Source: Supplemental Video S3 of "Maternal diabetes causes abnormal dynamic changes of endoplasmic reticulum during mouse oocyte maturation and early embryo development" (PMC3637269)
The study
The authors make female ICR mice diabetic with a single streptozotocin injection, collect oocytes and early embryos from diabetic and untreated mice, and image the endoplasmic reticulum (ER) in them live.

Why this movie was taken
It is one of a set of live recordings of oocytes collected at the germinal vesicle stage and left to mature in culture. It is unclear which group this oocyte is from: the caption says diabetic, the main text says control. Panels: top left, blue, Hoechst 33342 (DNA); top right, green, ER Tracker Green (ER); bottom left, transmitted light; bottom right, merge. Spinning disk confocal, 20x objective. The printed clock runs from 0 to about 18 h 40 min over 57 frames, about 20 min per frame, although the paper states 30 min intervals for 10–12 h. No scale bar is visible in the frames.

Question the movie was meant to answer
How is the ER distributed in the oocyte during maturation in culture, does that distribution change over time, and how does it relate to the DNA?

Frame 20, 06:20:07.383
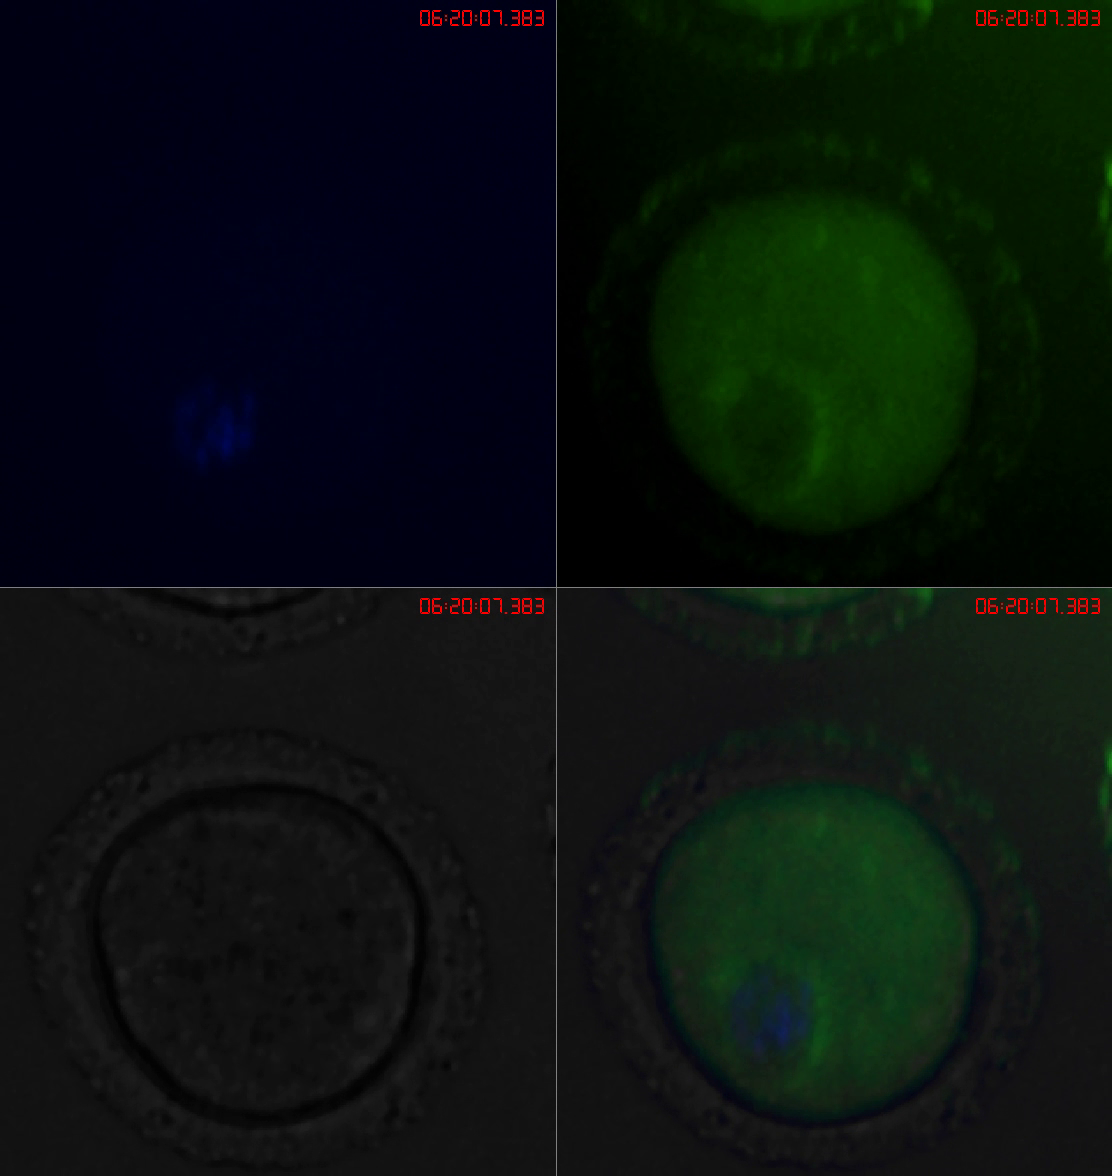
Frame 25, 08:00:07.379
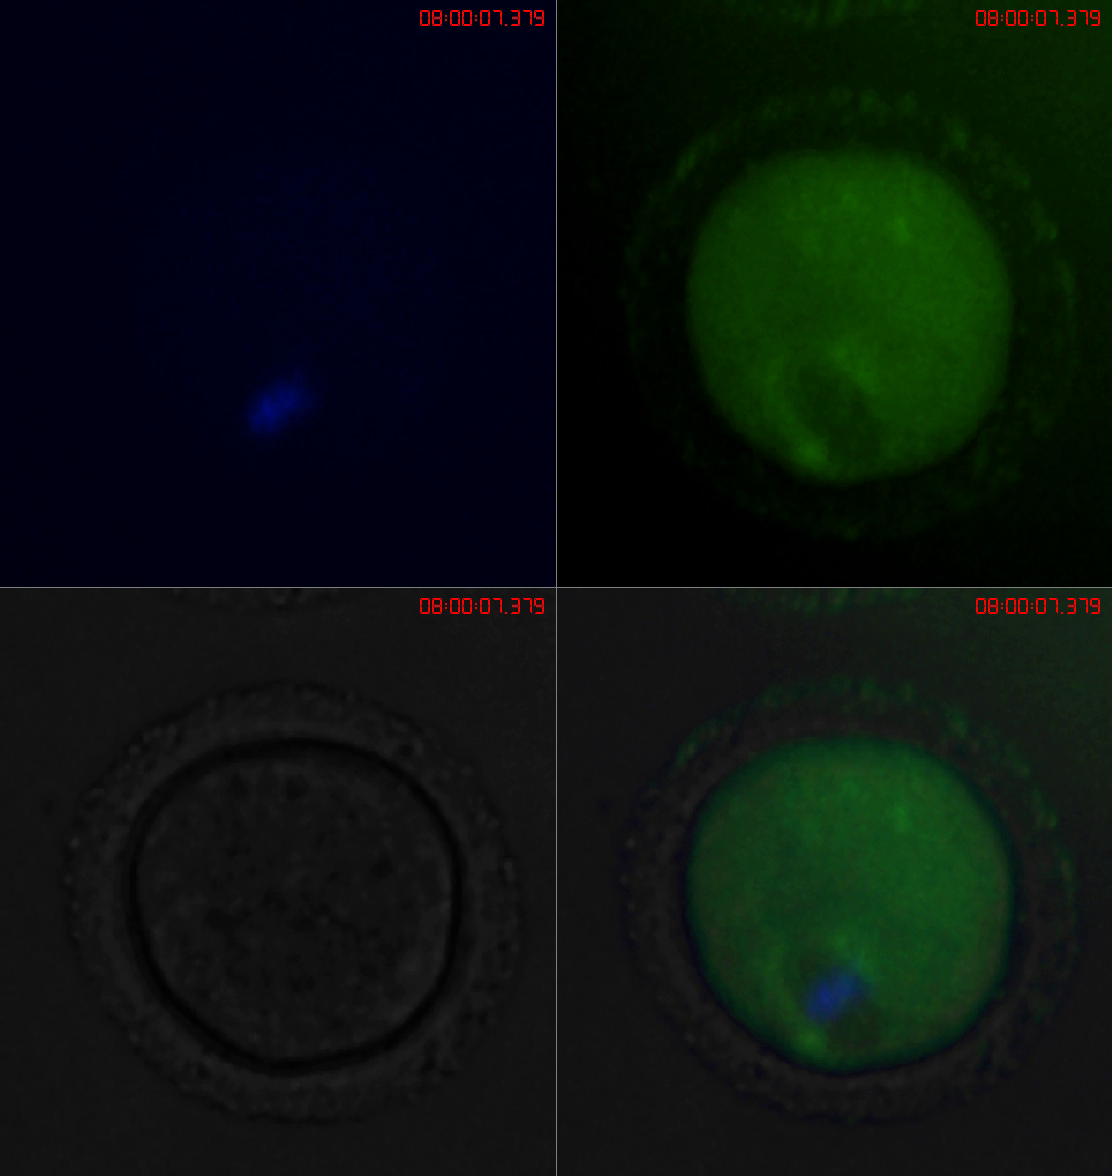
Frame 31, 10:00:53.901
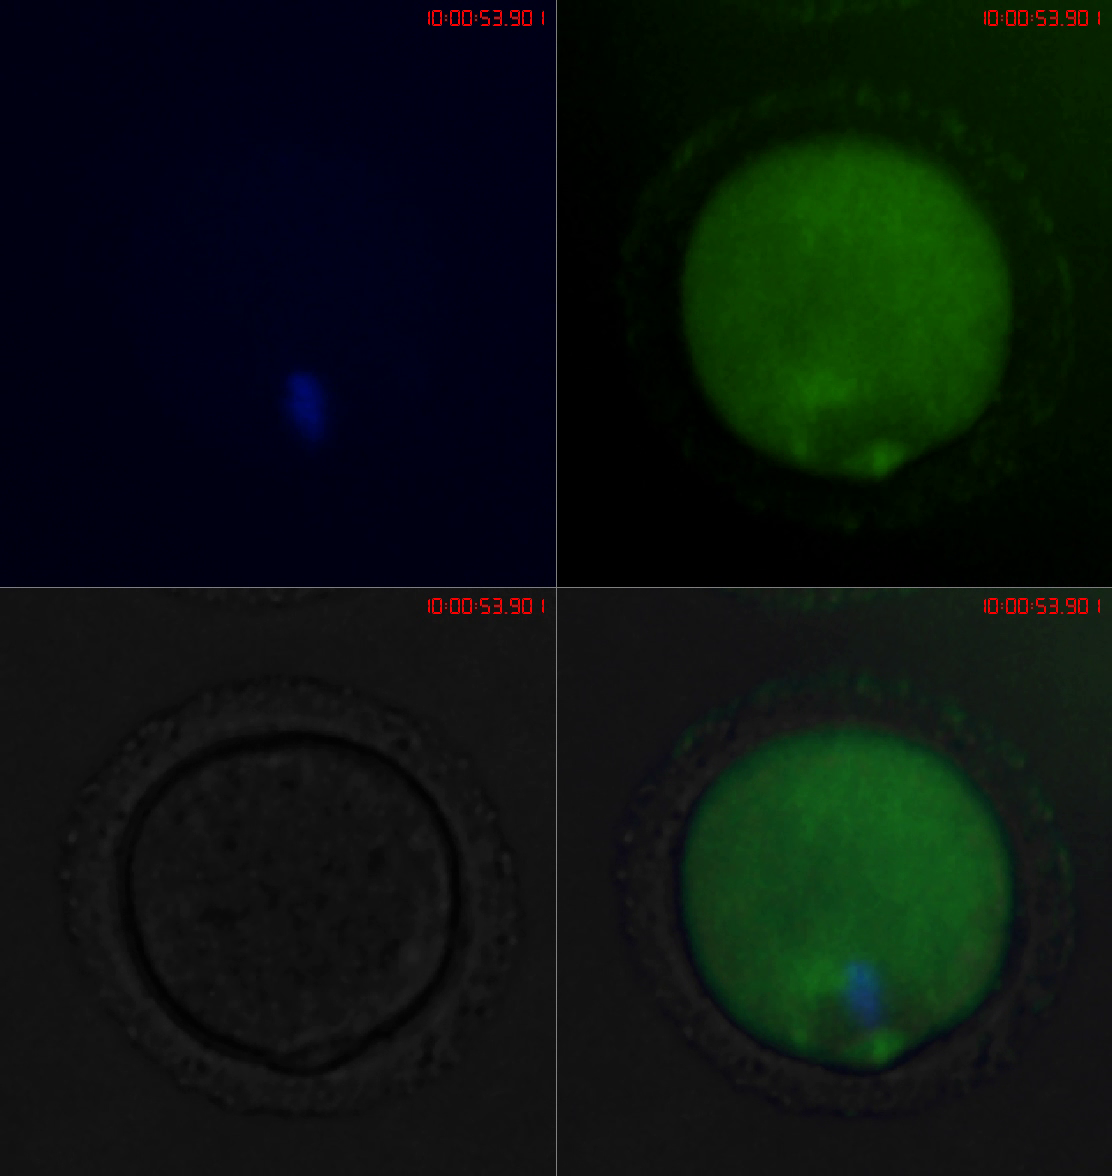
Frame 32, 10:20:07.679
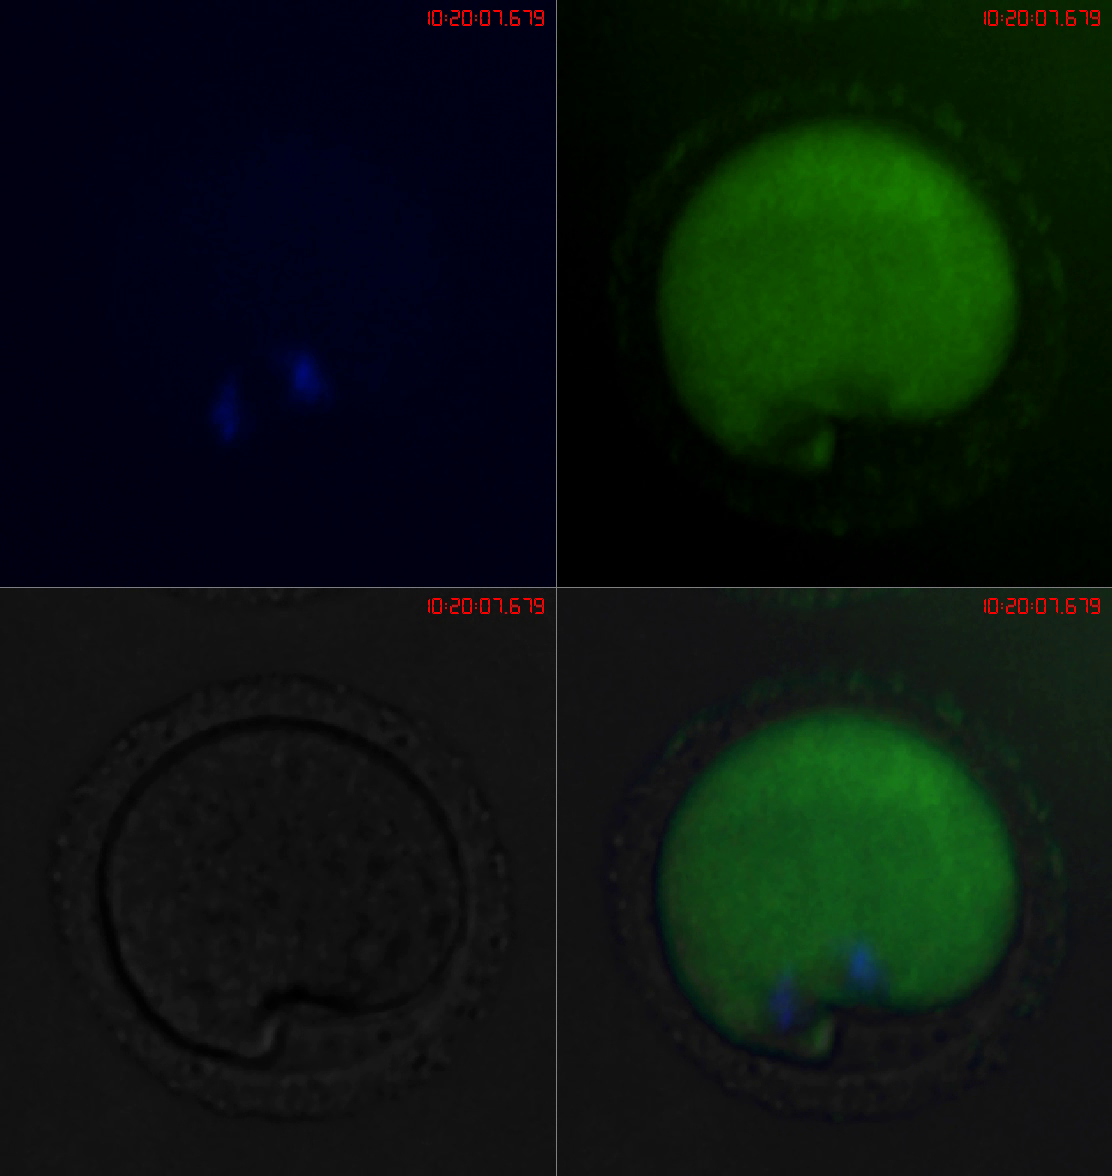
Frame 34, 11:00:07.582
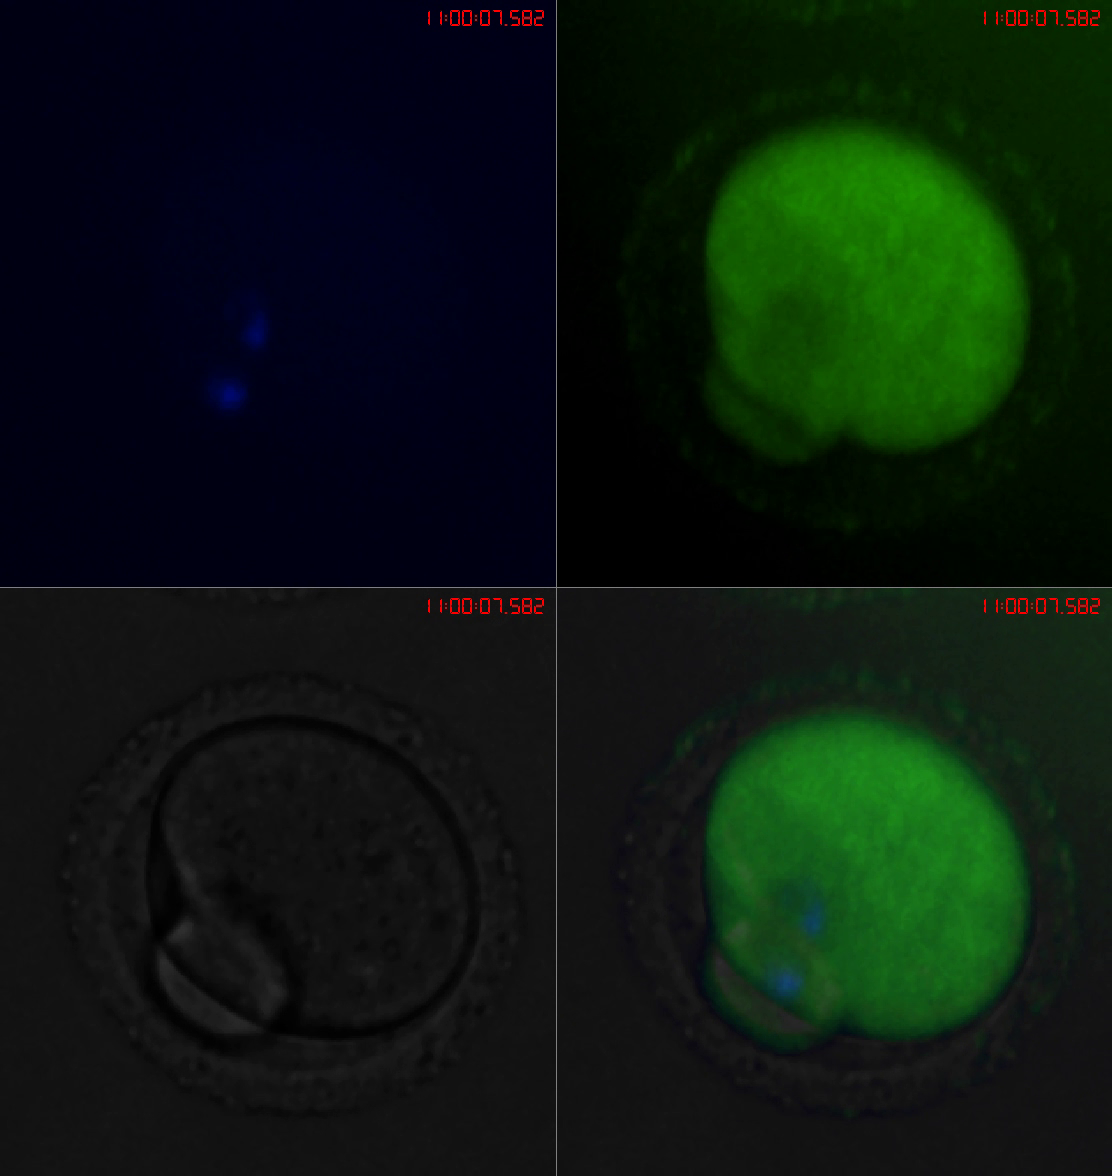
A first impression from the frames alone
A cortical ER patch travels with one edge of the chromosome plate and marks the future furrow site hours before anaphase. Seen: an ER patch brightens at the cortex by frame 23 (7 h 20), before most of the spindle turn. Its position then shifts along the cortex by roughly a quarter of the oocyte's diameter by frame 31, staying near the same plate edge. A separate ER spot near the opposite cortex barely moves, so whole-cell roll is a poor explanation. The cortex becomes pointed over the patch at 10 h. At 10 h 20 the furrow opens beside it and the patch sits on the lobe tip. Known: Ran-GTP around meiotic chromosomes remodels nearby cortical actin in mouse oocytes. Inference: chromosome signals may tether or recruit ER to the nearest cortex. The patch could mark the furrow site, or anchor the plate edge and so cause the turn. Passive trapping of ER between spindle and cortex would look similar.

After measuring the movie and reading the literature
Membrane patch follows turning spindle along egg edge
In one maturing mouse egg, the only one filmed through this division, a bright patch of internal membrane (endoplasmic reticulum) appears at the cell edge beside the division spindle and slides about 34 degrees along the edge as the spindle turns, coming to face the chromosomes; it looks like part of the known membrane coat around the spindle, and whether it influences division was not tested.

What cannot be tested comes first. This is one oocyte, the only one in five movies that completes meiosis I, filmed in one plane with a dye. Cause, three-dimensional shape and furrow prediction are untested.

What is seen: two ER stripes flank the spindle by frames 21-22. At frame 23 (7 h 20) a spot appears where the left stripe meets the cortex. It persists in nine of nine frames, 1.5-1.8 times brighter than neighbouring cortex and 3 to 10 standard deviations above cortex at the same radius elsewhere; frames 19-22, scored in the same way, give under 1. As the chromosome plate turns by about 85 degrees, the spot slides from 112 to 78 degrees, about a third of the oocyte's diameter. Cytoplasmic texture turns only about 2 degrees, so the oocyte is not rolling in plane. The gap to the outer plate edge falls from 0.33 to 0.14-0.21 of the radius. The first reader's observation holds.

Two parts of the reading do not. The patch is not attached to one plate edge: it begins beside the outer spindle pole and reaches the equator at frame 28. Nor does it mark the furrow hours ahead: it travels until about 9 h, and the furrow is seen at 10 h 20. From 9 h the patch lies at the spindle equator, where a furrow is expected anyway. The bright spot on the polar body lip at 10 h 20 is linked to the patch only by inference; texture matching across that jump failed.

The simplest explanation is the known ER coat of the meiosis I spindle (PMC3637269, PMC6959240, PMC11095938), with one side brought against the cortex as the spindle turns parallel. The patch is no brighter than the pole-side coat, and at frames 26-27 it is dimmer than the inner flank. One feature points the other way: at frames 29-31 ER peaks opposite the plate and drops 15 degrees to either side. But it rises again at 25-30 degrees, and frame 28 does not show the two-sided drop. Gathering by a cortical bulge or chromosome-induced actin is possible, untested.

The source paper uses this oocyte as its control in Figure 2A, where the patch is visible at 7 and 7.5 h but unmarked and undescribed. Unilateral furrows and protrusions over meiotic chromosomes are known from meiosis II. I found no report of an ER focus following the plate, but FitzHarris 2007, the key ER paper, was not opened. A modest lead, probably a new view of a known structure.

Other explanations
1. Chromosome (Ran/Cdc42/Arp2/3)-directed recruitment or tethering of ER to the cortex. For: plate-edge distance shrinks, then stays 0.14-0.21R; late focus opposite the plate in f29-31. Against: begins beside the outer pole, 0.33R along the spindle from the plate; no brighter than the rest of the sheath. Untested. About 20%.
2. Patch anchors the plate and causes the turn, or pre-specifies the furrow. For: visible before most of the turn. Against: it slides with the spindle and settles only 1 h 20 before furrowing. Untested. About 5%.
3. Optical or geometric effect (single plane, 20x, dye, focus drift, uneven illumination). For: no z data; overall green rises (median 54 to 76); left-lower rim is dimmer than the reference sector. Against: 1.5-1.8 times local neighbours in nine consecutive frames. About 8%.
4. Roll about an axis in the image plane. In-plane roll excluded; out-of-plane roll not measured, but granule texture persists. About 2%.

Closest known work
Nearest opened: PMC3637269 (this oocyte; ER ring goes with the spindle to the cortex; patch visible, not described). What is left as new: the measured slide with spindle rotation without cytoplasmic roll, and the late peak opposite the plate, in one oocyte.
PMC6959240 (passages): ER-like vesicle layer around the MI spindle nucleates actin through FMN2; same sheath, no focal cortical patch in the passages read.
PMC11095938 (passages): ER highly concentrated around the MI spindle; static images, no furrow link.
FitzHarris, Marangos and Carroll 2007: not opened, cited in PMC4814827 and PMC11095938; ER change in maturing mouse oocytes depends on cytoskeleton and dynein; the most likely place for an unseen prior report.
PMC3179692 and PMC8448345, passages: meiosis II protrusion, unilateral furrow over the midzone and rotation; same furrow geometry, no ER in the passages returned.
PMC6168559 (passages): in MI, protrusion began only in anaphase (20 of 20) and pre-anaphase parallel spindle orientation is disputed; this oocyte differs, with one plate still seen at the bulge, though 20 min sampling could miss anaphase onset.
PMC4814827, PMC8450121 (passages): no cortical patch found. PMC3690527 (abstract only): Cdc42-GTP at restricted cortex.

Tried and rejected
In-plane roll: rejected (net about -2 deg). Saturation: rejected. Patch tied to one plate edge: rejected (offset 0.33R to about 0). Early marking of the furrow site: rejected (34 deg travel). Patch brighter than the rest of the sheath: not found. Comparison with S1, S2, S4, S5: no comparable division. Mapping the f31 patch onto the f32 furrow by texture rotation: failed (r 0.18-0.28, -56.5 against 3.5 deg). Automatic rim peaks at f14-22 and f32-36 fell on non-patch maxima and are not used.

